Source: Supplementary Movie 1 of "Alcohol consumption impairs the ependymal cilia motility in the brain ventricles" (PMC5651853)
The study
The authors film motile cilia on the ependymal cells that line the brain ventricles, describe how they beat, and test whether ethanol affects the beating, in mouse brain slices and in rats dosed by mouth.

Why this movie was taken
It is part of the basic description of untreated cilia, which the authors sort into types by beating frequency and beating angle; this one is labelled Type I. It shows ependymal cells of the lateral ventricle in a fresh, thin sagittal brain slice from a wild-type C57BL/6 mouse, kept in medium at 37 °C. Single panel, differential interference contrast (DIC), 60x oil objective, greyscale, no fluorescent marker. Captured at 200 frames per second (5 ms per frame); 200 frames, so about 1 s in all. The printed clock runs from 00:00 to 03:19, which fits one count per frame and, read as minutes and seconds, does not agree with the stated rate. No scale given.

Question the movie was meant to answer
How do the cilia labelled Type I move, how often do they beat, and through what angle?

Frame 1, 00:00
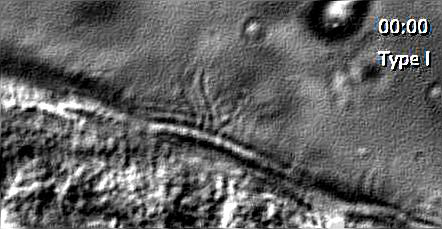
The ependymal cells form a one-cell-thick lining between brain tissue and the fluid-filled lateral ventricle, and each multiciliated cell carries a tuft of motile cilia on its apical surface. In motile cilia generally, dynein motors powered by ATP slide the outer microtubule doublets of a 9+2 axoneme past one another; the structural links between doublets turn that sliding into bending. A fast power stroke and a more bent recovery stroke make the cycle asymmetric, so the cilia push cerebrospinal fluid along the wall. In this slice the lumen holds medium instead, kept at 37 °C because dynein cycling depends on temperature. At 5 ms per frame, the recording should resolve each beat of these untreated cilia, giving the frequency and swept angle that define Type I.

Here the epithelium is cut in profile, its smooth apical border separating granular tissue from the lumen, and it looks intact. One tuft projects from the crest: a few long cilia stand nearly upright, others lean to either side, and some lie almost flat along the surface. This spread probably means the cilia are at different points of their cycle, although fixed differences in resting angle would look the same. A single frame cannot show beating or its direction.

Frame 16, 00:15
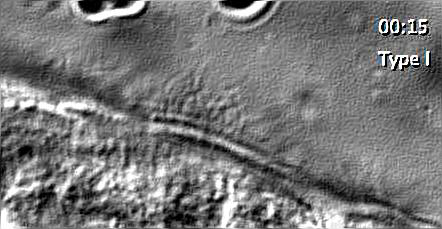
The ependymal cilia are beating: the tuft takes a new shape at almost every count while the apical border beneath it stays still. The long cilia that stood nearly upright at 00:00 lean low along the falling side of the wall by 00:02, about 10 ms later if each count is 5 ms. They then appear as a raised fan near 00:06, lean again at 00:08, rise by 00:11, lean by 00:14 and form a lower, tangled tuft now. This makes fixed resting angles a poor explanation for the earlier spread. The raised and leaning postures each return after about 5.5 counts, a cycle of roughly 27 ms or 37 Hz, so this tuft gives five or six samples per beat: enough for a frequency, too few to trace a stroke.

Particles in the medium travel steadily the same way, past the tuft and down the wall. The lean at 00:02 is therefore probably near the end of a dynein-driven power stroke. Neighbouring ciliated cells probably contribute to the flow, although bulk movement of the medium could add to it.

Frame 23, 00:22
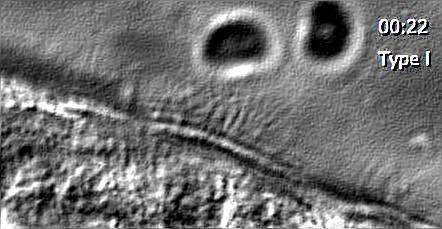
The ependymal cilia go through one more beat. The tuft rises from the tangle at 00:15 into a fan at 00:17, with some cilia near upright and others already leaning down the wall. One count later the visible cilia lie low in that direction, and they stay low or tangled until the tuft lifts at 00:21 and a row of nearly parallel cilia stands up at 00:22. A rapid lean with a slower return fits a power stroke down the wall followed by recovery. No rise intervenes between 00:18 and 00:20, so these two raised positions are one beat apart, about five counts or 25 ms. That agrees, within a count, with the cycle of roughly 27 ms seen since 00:00.

Two rounded bodies, probably blood cells or debris freed by slicing, drift down the wall. The trailing one, nearer the epithelium, gains on the leader. Wall friction alone should slow it there, so this favours flow driven by cilia, although their differing size and depth leave that unproven.

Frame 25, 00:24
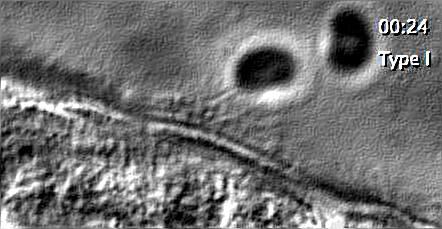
The ependymal cilia sweep down the wall again, and the nearby fluid moves in pulses. The row of nearly parallel cilia that stood up at 00:22 is still raised at 00:23, leaning slightly further down the wall. By 00:24 it has given way to a low tangle, with one long cilium slanting toward the trailing body. The quickest change therefore falls in the last 5 ms, which fits a dynein-driven power stroke, although a cilium leaving focus would also disappear.

The trailing body travels about 1.7 times as far in that step as in the one before and comes closer to the wall, while the leader, further from the cilia, keeps a nearly steady pace. At this scale viscosity outweighs inertia, so a particle speeds up only while it is being pushed. A push felt mainly by the body nearer the wall favours cilia-driven flow over uniform bulk drift. The body also jumped just as far on reaching 00:22, while this tuft was standing up, so the surges cannot be assigned to this tuft's stroke; other cilia nearby may be pushing.

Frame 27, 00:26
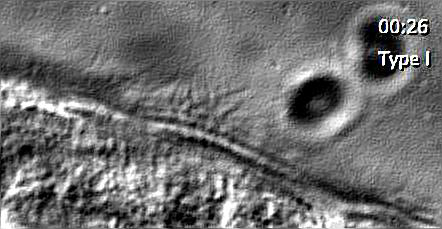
The ependymal tuft is part-way through recovery. A few slanting cilia emerge from the low tangle at 00:25, and by 00:26 several nearly parallel ones form a fan that still leans about 30 degrees down the wall, so this is not yet the fully raised posture. Raised postures at 00:00, 00:06, 00:11, 00:16–00:17 and 00:21–00:22 are on average 5 to 6 counts apart, a cycle of about 27 ms or 37 Hz. Phase differences between cilia blur any single interval.

The trailing body surges again from 00:25 to 00:26, about 1.7 times the step before, while the tuft is rising. Its long steps thus fall into 00:22, 00:24 and 00:26, every second count, much faster than the tuft's own cycle. They probably come from cilia at other phases, or from a rhythm too fast for these samples. The leader's pace varies much less over the same counts, so uneven frame timing is a poor explanation. The body's wall-side face turns forward along the flow, as expected if fluid moves faster nearer the wall, although tumbling or a cilium's touch could also turn it.

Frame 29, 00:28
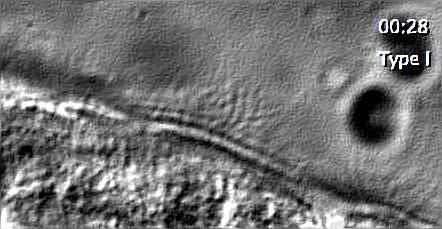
The ependymal tuft reaches the raised part of its beat, now with its cilia well aligned. The fan at 00:26 gives way at 00:27 to a row of nearly parallel, curved cilia, the most upright posture since 00:00, which sits lower and slightly further down the wall by 00:28. Five cycles have passed between those two upright postures, in 27 counts. The period is therefore about 27 ms, or 37 Hz, close to the 36 Hz mean reported for rat ependymal cilia filmed at 37 °C (PMC3555703). Cilia on one cell are probably held near a common phase by shared fluid and aligned basal bodies.

The trailing body keeps turning the same way, its wall-side face forward, through roughly 45 degrees in 10 ms, while travelling about twice as far per count as the leader. It has passed this tuft, so a touch from it cannot easily explain the turning. Continued shear, with faster fluid near the ciliated wall, fits better, although drag from the nearby leader may contribute.

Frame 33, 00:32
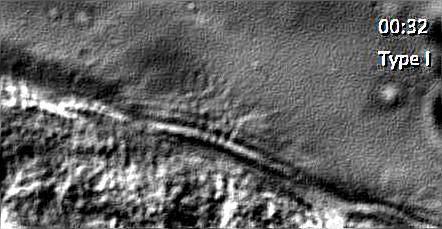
The ependymal tuft leans down the wall, less tidily than before. Its aligned row at 00:28 breaks up within one count into short cilia lying low, and although some slanting cilia fan out at 00:30, the average lean goes on deepening, from about 10 degrees at 00:27 to nearly 40 at 00:31. A lean spread over four counts shows that the tuft's cilia do not all make their fast stroke together. By 00:32 one cilium stands steep at its base with its outer part folded down the wall. That shape fits recovery, with the base swinging back before the tip, as a bend travels outward. The tuft as a whole has not stood up again by 00:32, which is still within one 27 ms cycle of 00:27.

The trailing body keeps an even, fast pace through the collapse of the row at 00:29 and slows only afterwards, nearer the edge of view. A small particle behind it makes one long step as the row collapses, then shorter ones. The two therefore do not share a pulse that can be credited to this stroke.

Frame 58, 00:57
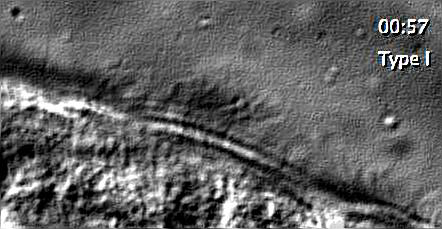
The ependymal cilia keep beating, with no sign of slowing or locking into one phase. One long cilium stands almost upright at 00:36, slender cilia slant well down the wall at 00:40, the tuft is low and indistinct at 00:44, steep cilia reappear by 00:53, and by 00:57 most form a low tangle. Followed through every count since 00:00, the tuft's lean keeps a rhythm near 37 Hz. The wall just upstream behaves differently: its short, poorly resolved cilia make the ciliated fringe flicker at about 65 Hz, a period of three counts, which bare tissue does not show. Cells a short way apart on this wall therefore probably beat at different rates. The upright and slanting postures in the main tuft differ by roughly 50 to 60 degrees, a minimum for the swept angle if they are extremes of the same stroke.

The earlier pair of bodies has left and new particles appear at almost every sample, so flow continues, though most cannot be followed individually. A diffuse shadow drifts much more slowly down the wall into the tuft. It is probably an out-of-focus body, though overlapping cilia at another depth could contribute.

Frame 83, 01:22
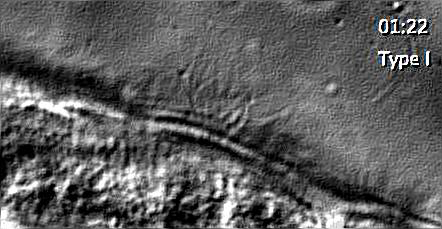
The ependymal cilia keep beating without slowing. The tuft passes from the low tangle at 00:57 through slanting cilia at 01:01 to a steep, near-parallel row at 01:05, stays raised at 01:10, then leans progressively lower through 01:14 and 01:18. This slow rise and fall is a stroboscopic effect of sampling every 20 to 25 ms: between those samples the tuft rises and leans repeatedly, with raised peaks near 01:01, 01:05, 01:11, 01:17 and 01:21. They are about five counts apart, near 40 Hz, and a sixth beat does not fit between the low postures.

At 01:22 an upright cilium, slanting ones and one lying far down the wall coexist, spanning roughly 70 degrees. Phase evidently differs along the tuft, and this spread across different cilia is not one cilium's swept angle.

The diffuse shadow passes through the tuft to its downstream side, several times slower than a round body further into the lumen, seen at 01:10 and apparently again at 01:14. Its drift supports a passing out-of-focus body over fixed overlapping cilia. It is probably slowed by friction near tissue at another depth.

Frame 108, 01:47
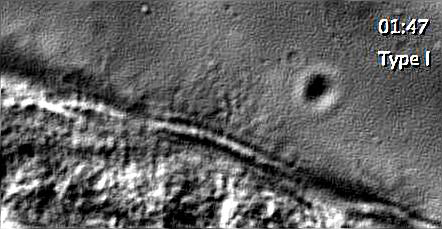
The ependymal cilia keep cycling without visible fatigue. The tuft slants down the wall at 01:26 and 01:30, holds tall, steep cilia at 01:34 and 01:39, leans again at 01:43 and is a short tangle of mostly steep cilia at 01:47. Between these samples it leans fully at about 01:25, 01:31, 01:36 and 01:42, five to six counts apart, so the rhythm near 36 Hz persists and the slow change is again stroboscopic. Steep and strongly slanting cilia still coexist at 01:39, so phase remains spread.

A large round body, probably a loose cell, moves between 01:43 and 01:47 on a path steeper than the wall, drawing closer to it. Cilia may be drawing fluid toward the surface, though settling or bulk flow could do the same. Its steps alternate between long and short at every count, by about twofold, as it passes above the tuft. The same two-count pulsing was seen in the body passing the tuft near 00:24, so fluid close to these cilia is probably pushed in pulses much faster than the tuft's 28 ms cycle. It covers about twice the distance of a body deeper in the lumen between 01:26 and 01:30, which weakly supports faster flow near the cilia; that body is cut by the frame edge, and depths may differ.

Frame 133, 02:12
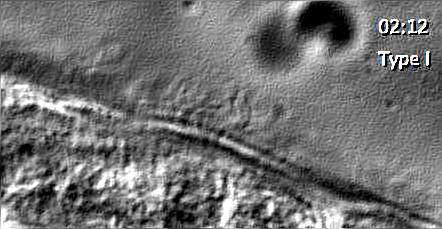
The ependymal cilia keep beating, but the tuft moves together less well. Steep, nearly parallel cilia stand up at 01:51, arch down the wall by 01:55, remain slanted through 02:04, fan upward again at 02:08 and form a low group with short, curved cilia at 02:12. Followed count by count, the average lean varies only slightly from 01:51 to about 02:01, then swings fully again, from upright near 02:08 to strongly leaning at 02:11. Individual cilia go on moving throughout, so the flat stretch probably means that unequal phases cancel, not that beating stops, and it yields no clean period. The curved shapes at 02:12 would suit recovery bends, though overlap could mimic them.

The large round body runs almost parallel to the wall from 01:47 to 01:51, so its earlier approach did not persist and is weak evidence for fluid being drawn inward. It still alternates long and short steps. A pair of large, blurred bodies deeper in the lumen advances at roughly half its speed, without that alternation. Between 02:08 and 02:12 the pair turns so that its trailing member swings toward the wall, the rotation expected if fluid moves faster near the cilia; tumbling of one irregular body remains possible.

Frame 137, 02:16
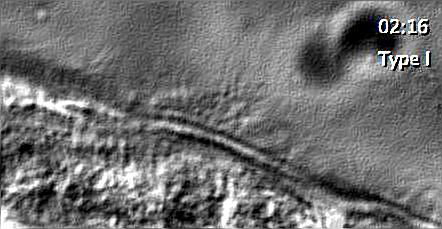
The ependymal cilia complete much of one beat here, with every count sampled. The short, curved cilia at 02:12 give way to a fan by 02:13, which supports reading those curves as recovery bends. Raised and slanting cilia coexist through 02:14, and slender ones still stand upright at 02:15. By 02:16 the tuft slants and arches down the wall, a quick change that again fits a dynein-driven power stroke. The upstream half does most of the rising, to within about 10 to 20 degrees of upright at 02:13–02:14, while the downstream half stays near 30 degrees. Raised cilia therefore persist for about three counts, or 15 ms, partly because different cilia stand up in turn; this fits the cycle of about 28 ms seen in the earlier, more orderly beats.

The blurred pair keeps moving down the wall at a fairly even pace through both recovery and lean. Flow deeper in the lumen is probably smoothed over many cilia beating at different phases. Its trailing member swings slightly further toward the wall, continuing the earlier turn, but the change is small.

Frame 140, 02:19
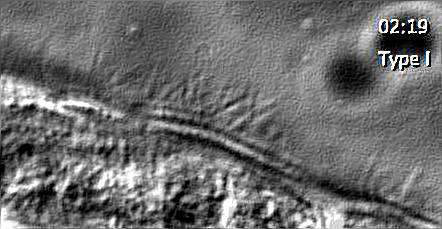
The ependymal cilia stand up again almost at once. Only one count after the tuft arched low at 02:16, steep cilia rise from its upstream end and a slanting, near-parallel row from its downstream end. Raised cilia persist through 02:19. A rise this quick is hard to reconcile with slow recovery, so these are probably partly different cilia, out of phase with those that had just leaned. The tuft's average lean barely changes meanwhile, near 30 degrees, because its ends are at different phases: by 02:19 the upstream half is rising and the downstream half leaning. This stretch therefore gives no reliable period.

Slender upright cilia also appear on the wall upstream by 02:18 and downstream by 02:19, direct support for neighbouring cells sharing the pumping. A small particle nearer the wall covers roughly twice the distance of one farther out between 02:18 and 02:19, again fitting faster flow near the cilia if their depths match. The blurred pair drifts on without clear further turning.

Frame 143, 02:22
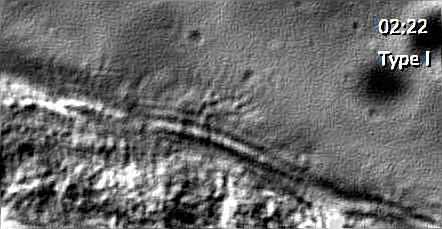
The ependymal cilia finish another pass from raised to lowered, with the downstream end of the tuft going first. Its slanting row at 02:19 has mostly sunk by 02:20, while steep cilia persist mid-tuft until 02:21. The two halves are then about 20 degrees apart in lean, the upstream near 20 and the downstream near 40. By 02:22 the visible cilia are short and curved, including one upright at its base and bent down the wall beyond it, like the probable recovery shape at 00:32. With the ends out of step, low postures at 02:12, 02:16 and 02:22 need not belong to the same cilia, so spacing them gives no trustworthy frequency here. The delay along the tuft could be a phase lag passed between cilia, but one such pass cannot establish a travelling wave.

Small particles above the tuft and deeper in the lumen drift at broadly similar rates, and the blurred pair is only slightly slower. Any speed gradient is modest here, or hidden by differences in depth, and bulk drift remains a possible contributor.

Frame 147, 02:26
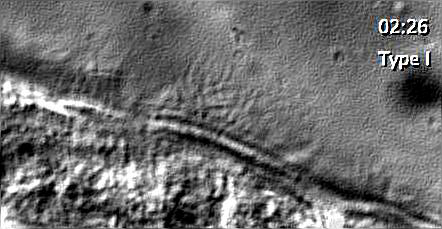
The ependymal cilia keep beating, but subgroups within the tuft rise and fall out of step. Steep and slanting cilia emerge by 02:23 from the curved ones at 02:22. Some cilia at the upstream end lie low at 02:24 while the tuft on average stands near its most upright, and a broad, nearly parallel fan stands up at 02:25. It is still raised, more arched, at 02:26. Two low phases only two counts apart are too close for one cycle of about 28 ms, so they are probably different cilia. Downstream, slender upright cilia appear by 02:24 and a low-slanting one at 02:26, again showing neighbouring cells beating.

The leading blurred body leaves while the trailing one advances evenly. A small particle far into the lumen covers roughly three times its distance per count, which does not fit distance from this wall alone setting flow speed. Depth probably matters more, with the blurred body perhaps slowed near tissue outside the focal plane.

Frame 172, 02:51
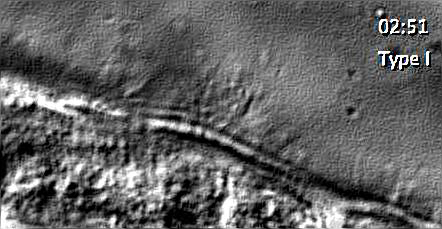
The ependymal cilia keep beating, the main tuft perhaps a little more slowly, and its downstream neighbour is caught in clearly different postures. The arched fan at 02:26 is steep by 02:30 and still raised at 02:34. Steep cilia stand beside slanting ones at 02:38, more lean down the wall by 02:43, and long, slender ones lie low at 02:47. By 02:51 short, steep cilia have returned. The gradual lowering is stroboscopic: between samples the tuft stands up near 02:30, 02:37, 02:44 and 02:50, six to seven counts apart, or about 30 Hz. That is slower than the early 37 Hz, but with phases now mixed a real slowing is uncertain.

At 02:47, while the main tuft leans low, slender cilia downstream stand nearly upright. Neighbouring cells thus beat at different phases, which would smooth the flow. The fringe upstream flickered nearly twice as fast as this tuft in the early counts, so neighbours may also differ in rate, and a single metachronal wave through all of them becomes less likely.

The last blurred body leaves after 02:30. New bodies and particles keep arriving, so flow persists, but most move too far between samples to be matched, and they add nothing secure about a speed gradient.

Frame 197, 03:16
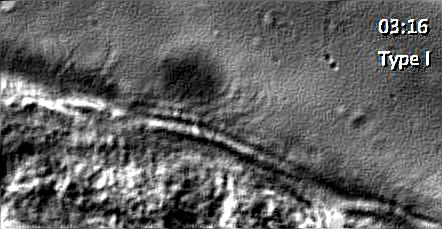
The ependymal cilia keep beating to near the end of this roughly one-second recording. The main tuft's short, steep cilia at 02:51 give way to slanting ones by 02:59, mixed slanting and low ones at 03:04, steep ones at 03:08 and a spread fan at 03:12. By 03:16 it lies low, although a blurred body's shadow hides part of it. The average lean varies little until about 03:08, as if phases were mixed, then swings widely, upright at 03:11–03:14 and strongly leaning at 03:16. The beat is therefore not failing, although over the last quarter of the recording its fitted rhythm is near 33 Hz, against 37 Hz at first, and less regular. Just upstream, slender cilia stand up at 02:55 and again at 03:16 while the main tuft is low; that fringe still flickers near 70 Hz, so the neighbours differ in rate as well as phase.

The body, probably a loose cell out of focus, drifts almost level at first, then turns downward as the wall does, so the flow follows the ciliated surface. It moves about a third faster from 03:08 onward, as it reaches the tuft. Local pumping could explain this, but its shadow also enlarges, so it may have drifted to another depth with faster fluid.

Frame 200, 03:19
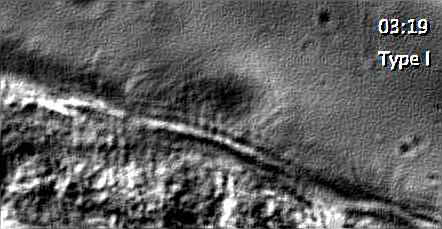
The ependymal cilia end the recording in mid-cycle, rising again. The main tuft is still mostly low at 03:17, slanting cilia emerge at 03:18, and by 03:19 short, steep cilia stand mid-tuft between a curved one upstream and slanting ones downstream. The average lean falls from about 40 degrees at 03:16 to under 20 at 03:19. A recovery spread over about 15 ms is half of the 27 to 30 ms cycle that the tuft has kept through the recording, roughly 33 to 37 Hz. The posture range of 50 to 60 degrees remains a minimum swept angle, since no single cilium was tracked.

The loose cell advances unevenly along the curving wall while the tuft rises, with its step into 03:18 about twice the one before. Pulsed pushing by cilia could cause this, but overlapping cilia blur its edge. A smaller body farther into the lumen covers about a third more distance, also in uneven steps. The cell is out of focus and slower than sharp particles at similar heights elsewhere in the movie, so it is probably held back at another depth, and the comparison says little about near-wall flow. Its shadow now shrinks beneath the overlapping cilia, so its enlargement at 03:16 was weak evidence of a depth change.

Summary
Multiciliated ependymal cells line the ventricle, and their apical cilia move the fluid beside them. In motile cilia generally, dynein slides axonemal doublets and structural links convert sliding into bending. Here the main tuft changes posture within single 5 ms counts while the apical border stays still. Its cilia rise together and lean down the wall about every 27 ms at first (raised at 00:00, 00:06, 00:11, 00:17, 00:22 and 00:27). Strokes probably run down the wall, the way particles travel, and shapes bent over an upright base (00:32, 02:22) fit recovery. Averaged over the tuft, though, leaning is not faster than rising, so the movie does not prove a fast power stroke. Slow rises and falls in sparse samples are stroboscopic. Later the tuft's halves fall out of step (02:13–02:22), and its rhythm becomes less regular and perhaps slower. Beating continues to 03:19. The flanking wall upstream, and less clearly downstream, flickers nearly twice as fast as the main tuft. Loose bodies keep passing, probably driven by many unsynchronised cilia, with bulk flow a possible contributor.

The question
Partly. The cilia beat continuously to and fro. The main tuft's lean has one clear rhythm, about 37 Hz early and near 33 Hz late, a difference only suggestive of slowing; no peak appears at 56 Hz. The cilia on the neighbouring wall flicker at roughly 62 to 70 Hz. The authors' legend sets Type I at 60 Hz or more and 90 degrees or less. The flanking wall fits that frequency; the conspicuous tuft, by its lean, does not, and which cilia the authors counted is unknown. At 200 frames per second a 65 Hz beat has only three samples, and part of the flicker could be a harmonic. The tuft's mean lean runs from about 10 to 45 degrees down the wall from upright, and most individual cilia lie between slightly upstream of upright and 55 to 60 degrees. Upright and slanting postures (00:36, 00:40) differ by 50 to 60 degrees. These are compatible with 90 degrees or less, but no single cilium was tracked.

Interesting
First, neighbouring cilia differ in rate as well as phase. I am fairly sure that the upstream fringe and main tuft have different rhythms (about 65 and 36 Hz), less sure of the cause. Different rates would smooth the flow and argue against one metachronal wave along the whole wall. Kymographs along the wall at 500 frames per second or more would show each cell's true rate and any travelling phase.

Second, fluid probably moves faster near the cilia. Among some 30 sharp particles followed over several counts, those within about two cilium lengths of the wall move roughly twice as fast as those farthest out, and one loose body turns with its wall-side face forward (00:26–00:28). I have moderate confidence, since depth is unknown and some links may be chance. Beads at known depths, with cilia active and then arrested, would separate ciliary pumping from bulk drift.

Third, bodies passing close to the tuft move in pulses, with long and short steps alternating every count (00:22–00:26, 01:44–01:50). Bodies deeper in the lumen at the same or nearby times vary much less, so uneven frame timing is unlikely. The pulses are too fast for the tuft's own cycle and may be aliased. Faster, timestamped recording of cilium angle and bead speed would test their source.

